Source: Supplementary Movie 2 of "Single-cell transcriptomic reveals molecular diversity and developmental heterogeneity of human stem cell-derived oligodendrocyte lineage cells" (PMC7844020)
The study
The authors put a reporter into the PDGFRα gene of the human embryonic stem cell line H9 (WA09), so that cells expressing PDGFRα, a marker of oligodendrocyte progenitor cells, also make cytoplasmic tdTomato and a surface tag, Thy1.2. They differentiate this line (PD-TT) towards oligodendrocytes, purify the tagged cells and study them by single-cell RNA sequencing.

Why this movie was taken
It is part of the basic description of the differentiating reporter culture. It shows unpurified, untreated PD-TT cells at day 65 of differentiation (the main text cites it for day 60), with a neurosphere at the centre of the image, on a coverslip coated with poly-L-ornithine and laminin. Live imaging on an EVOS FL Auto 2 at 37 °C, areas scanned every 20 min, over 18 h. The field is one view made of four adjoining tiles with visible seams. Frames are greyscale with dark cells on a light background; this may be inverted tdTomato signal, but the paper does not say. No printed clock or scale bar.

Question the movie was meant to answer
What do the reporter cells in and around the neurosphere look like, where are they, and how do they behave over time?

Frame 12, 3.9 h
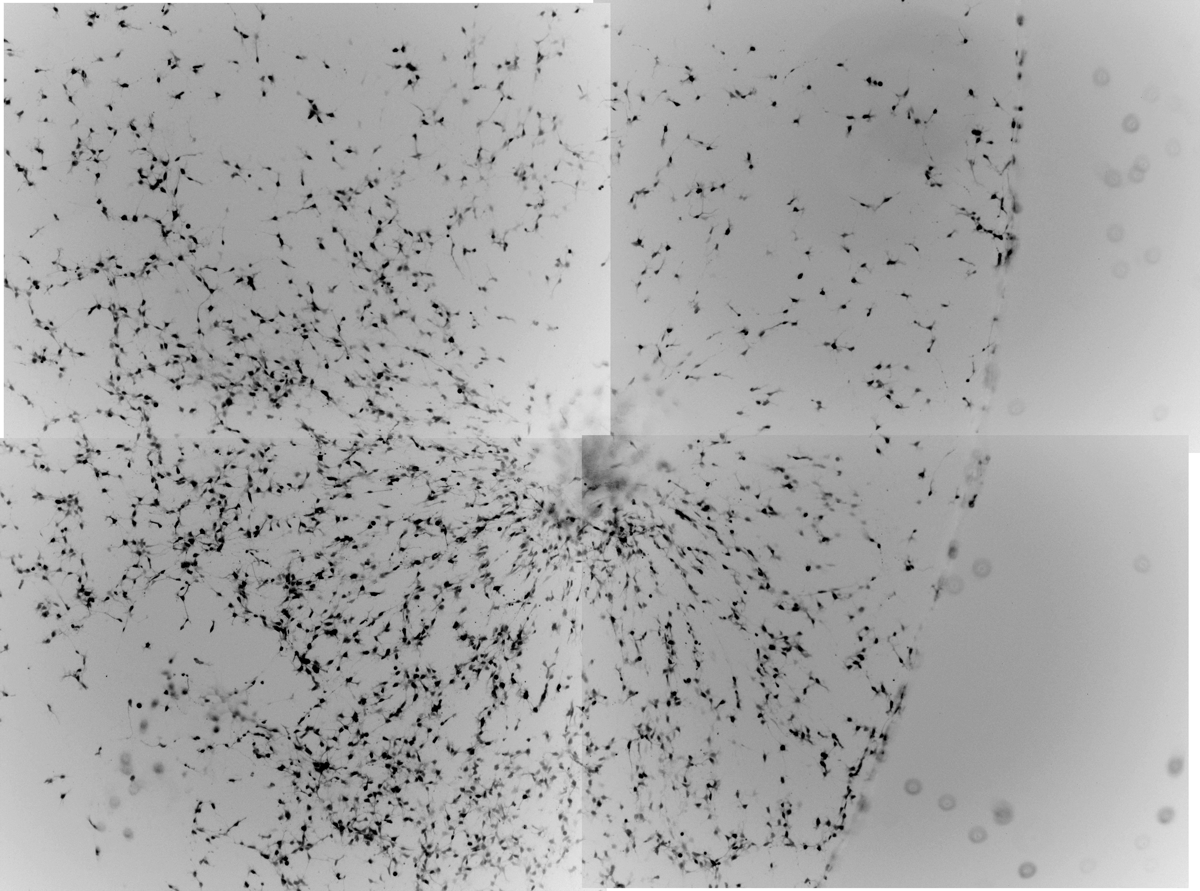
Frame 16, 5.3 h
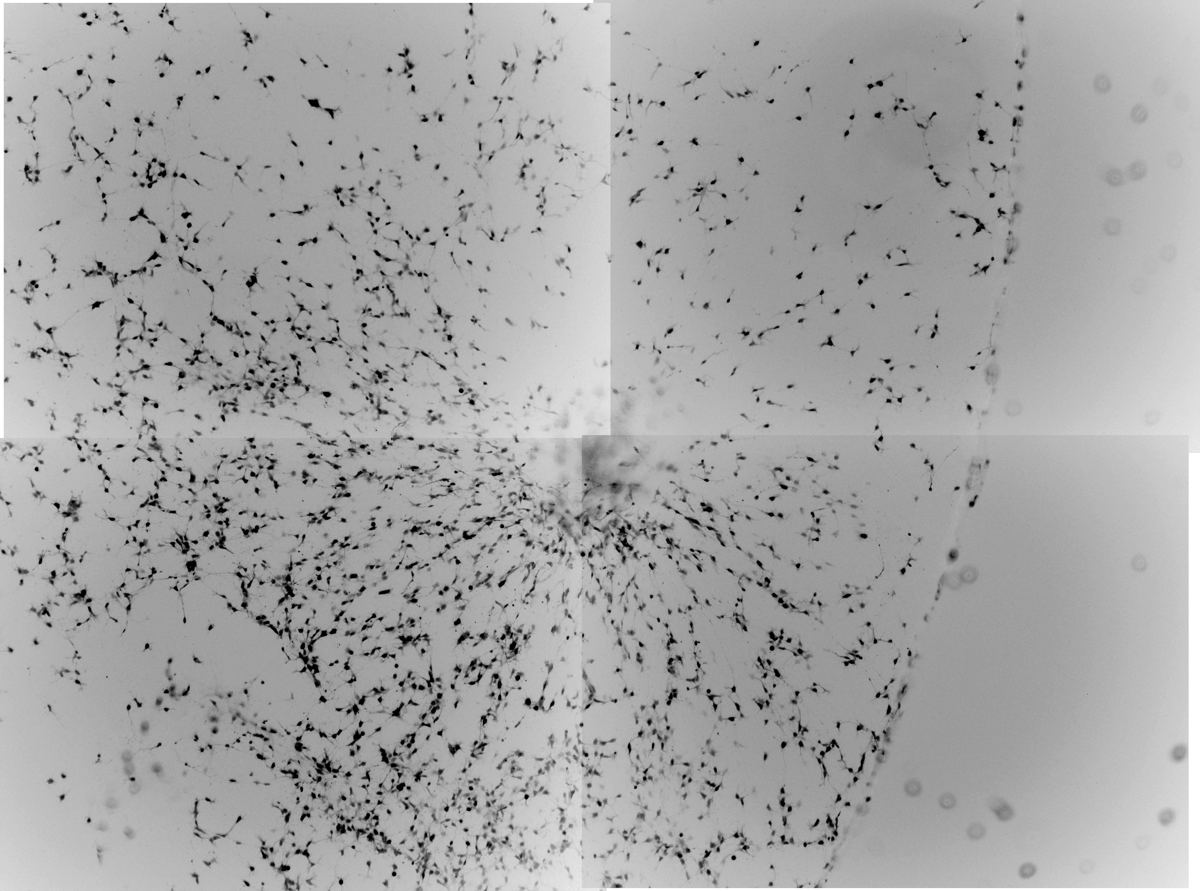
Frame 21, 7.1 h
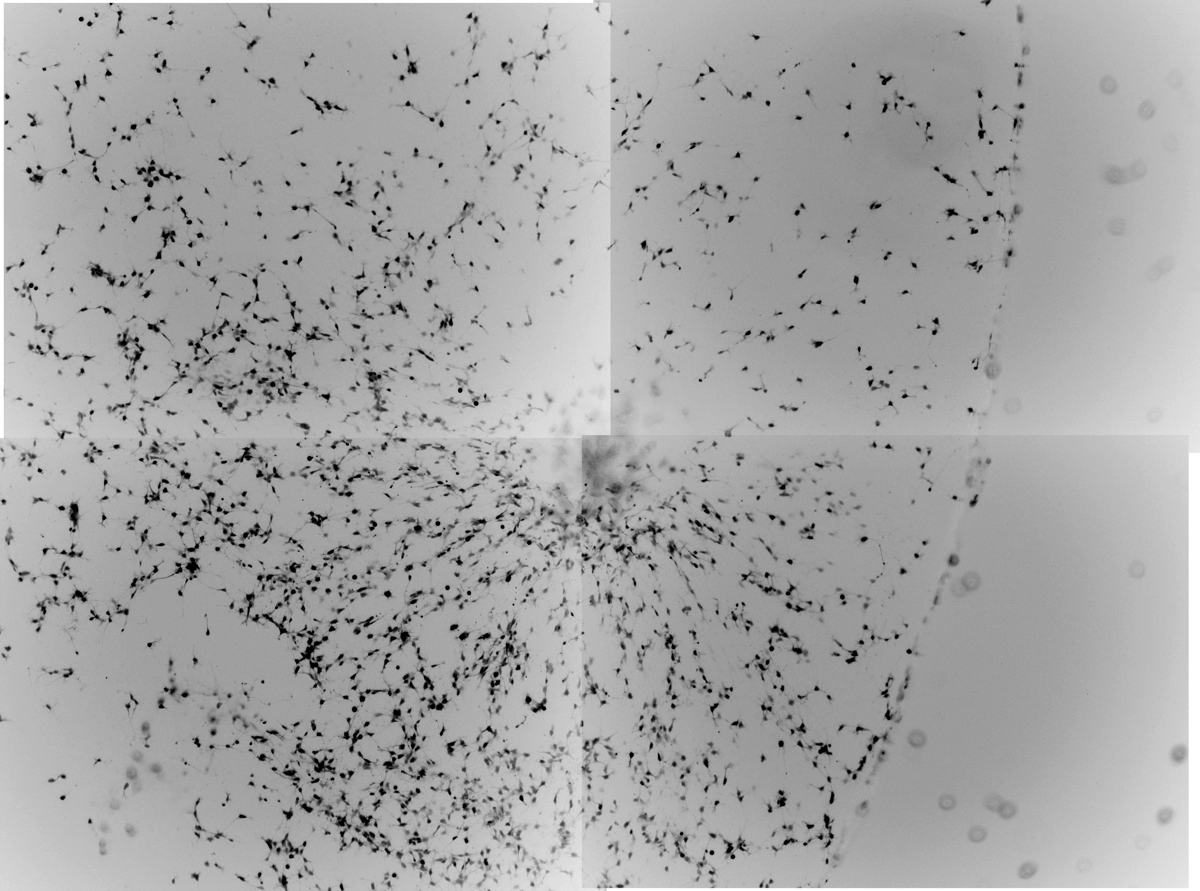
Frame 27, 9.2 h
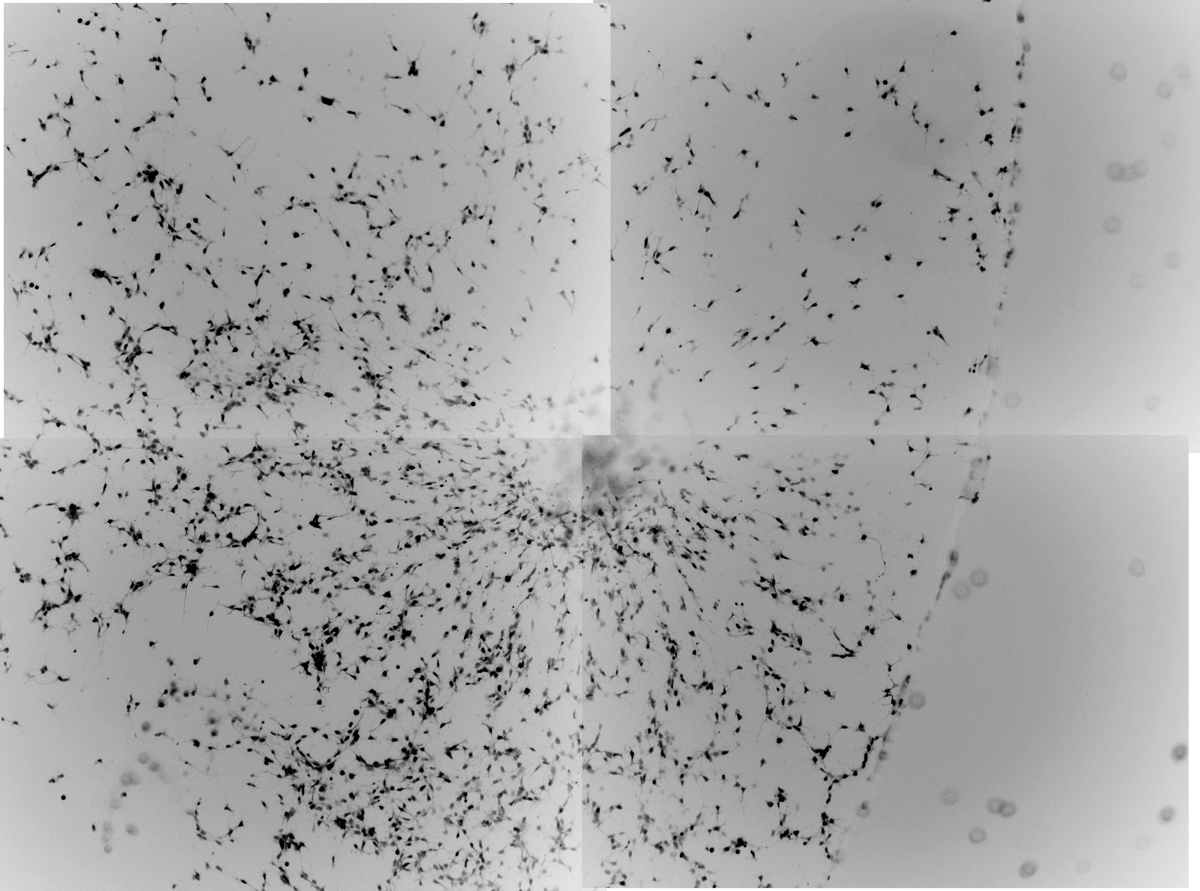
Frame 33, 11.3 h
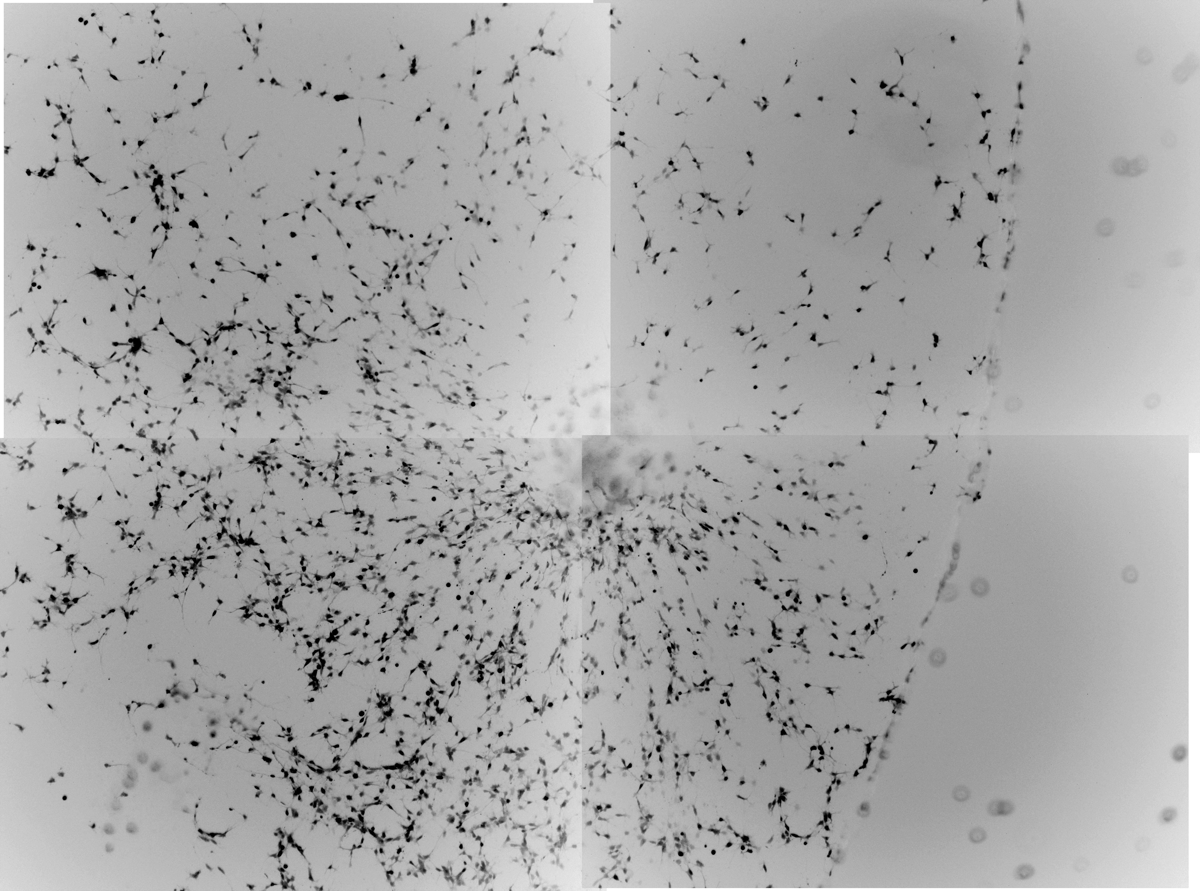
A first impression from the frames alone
Reporter cells condense, slacken and condense again at nearly the same sites. Seen: the tip group is dense or star-shaped near 6.0, 8.1-9.5, 13.1-14.8 and 16.9-18.0 h and looser near 7.1 and 11.3 h, yet stays in nearly the same spot. The neighbouring knot is found near one location from about 4.6 h to the end. The notes treat these as separate temporary bouts, but the fixed positions suggest a lasting anchor, with cells loosening and regathering around it. Inference: an adhesive patch, an unlabelled cell, or a meeting point of hidden neurites could hold each site. Pure cell-cell attraction would be expected to let nodes wander more. Known: OPCs in living tissue usually repel on contact, so repeated gathering is notable.

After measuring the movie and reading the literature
Cell clumps stay put without proof of anchor
In one movie, clumps of human oligodendrocyte-progenitor reporter cells stay in roughly the same places for hours and one visibly tightens, slackens and tightens again, but cells simulated as wandering slowly and independently give clumps that stay put and fluctuate about as much, so a hidden anchor is not shown, although the clumps are denser than such wandering predicts.

What counts against my reading comes first. The named rim sites are denser than slow independent wandering predicts: tip, knot A and knot B together exceed all 30 null runs from frame 12 and all 30 from frame 25. The sites were chosen because they were dense, but even the best point on the rim passes its 95% null level from frame 12 (4.59 against 4.37), though not from frame 25. Something besides wandering probably adds density. The decisive test, staining fibres and nuclei below the clumps, cannot be done from the movie.

What is seen: in one movie, the tip group and the outer knot stay within roughly 15-30 px for 14 h or more, with negligible stage drift. The tip was not there at the start; the dense group lay about 40 px away and dissolved. The tip goes through one clear tight-loose-tight cycle, with compactness 2.99 at frame 25, 1.66 at frame 36 and 3.08 at frame 41. The slack phase claimed at 7.1 h is weak. Detections at the tip stay at 8-14, and the clump stretches and splits instead of emptying.

Do fixed positions demand an anchor? The reader expected unanchored nodes to wander. But trackable cells move only about 10 px in 12.7 h. Simulated cells given each other's steps make 15 hotspots that wander no more than the real ones by cell detections. By dark cover the real ones are somewhat steadier after frame 25 (8.1 against 10.4 +/- 1.3 px), the one position result in the anchor's favour.

Does density recur unusually often? A first null with perfect detection said yes (0 of 30 runs reached the real count from frame 25). When simulated frames went through the same detector, 16 of 16 and 11 of 16 runs had at least as many excursions as the data. Planted pulsing gave 3-4 cover excursions, against 1 at the real tip. A planted steady pull of 0.5 px per frame is usually detected; 0.25 often is not. So a weak anchor remains open.

Cause is untested. Adhesion or traction between cells, or crowding at the rim, are as able as an anchor to add density; purified cells also group. The paper shows clumps in stills over unlabelled fibres but does not discuss their dynamics. Movie 1 is too sparse. The nearest paper opened, PMC13542502, shows dynamic OPC-neuroblast junctions, not lasting nodes. What is new is small: one cycle, in one clump, in one movie.

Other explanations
A. Durable local anchor (sticky patch, unlabelled cell, neurite junction): about 12%. For: site excess density at the named sites, and steadier dark-cover peaks after frame 25; continuous unlabelled fibres lie under the cells at day 45-80. Against: tip group began 40 px away; hotspots wander at least as much as the null by detections; a pull of 0.5 px/frame or more would give larger z than most seen. Substrate is not visible and the decisive stain is impossible here.
B. Cell-cell adhesion or process traction: about 50% as a contributor. For: star shapes with converging processes; tightening without change in cell number; excess density over independent wandering; purified cells, with most unlabelled cells removed, also show groups with converging processes (Supp. Fig. 2). Against: no measurement here separates it from crowding or an anchor.
C. Edge crowding: about 40% as a contributor. For: tip and A lie on the patch rim; tip from frame 25 equals or falls below the null with a blocked edge. Against: A and B from frame 25 still exceed that null; net outward flow is near zero; interior maxima are nearly as dense.
D. Artefact of drift or display: under 5% for position. Detection flicker does explain the excess excursion count.

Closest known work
Nearest opened: PMC13542502, dynamic punctate adherens junctions between OPCs and neuroblasts in mouse explants, N-cadherin in OPCs. Same: changing contacts between OPCs and neural cells in outgrowth. Differs: heterotypic, mouse, Matrigel, no lasting nodes.
PMC5903643 (opened): model of OPC self-repulsion by contact inhibition, citing Hughes 2013. Same: OPC spacing. Differs: brain tissue and model; here cells in a dish stay in contact.
PMC8129100 (opened): neuron-astrocyte aggregation with fixed surface anchoring points in a model. Same: clustering with anchors. Differs: 3D, other cells, days.
PMC1481529 (opened): OPC time-lapse treated as independent cells; no clustering passage found.
PMC8128074 (abstract only): NG2-glia gather at wounds. PMC6934537 (abstract only): laminins and OPC migration.
Left as new: only the description of one tight-loose-tight cycle in a human OPC clump in one movie; no mechanism. Search was of openly licensed papers only.

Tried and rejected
Coarse versus fine map correlation (0.49 against 0.04 at 12.7 h) looked like anchoring, but independent displacement predicts more persistence. Turnover by tracks: of 5 tracks inside the tip at f18 that reached f25 all 5 stayed, but 0 unbroken tracks spanned f18 to f41; tracks break in clumps, so exchange is unmeasured. Outward piling-up: radial flow near zero. Null without a barrier: tip 4.12 against 2.28 +/- 0.56. Excess excursions in the perfect-detection null (and tip 3 against 1.27 +/- 0.45) were rejected as evidence because detector-matched runs reach or pass them. My earlier statement that selection removes the tip's excess was too strong: on the rim it does not from frame 12.

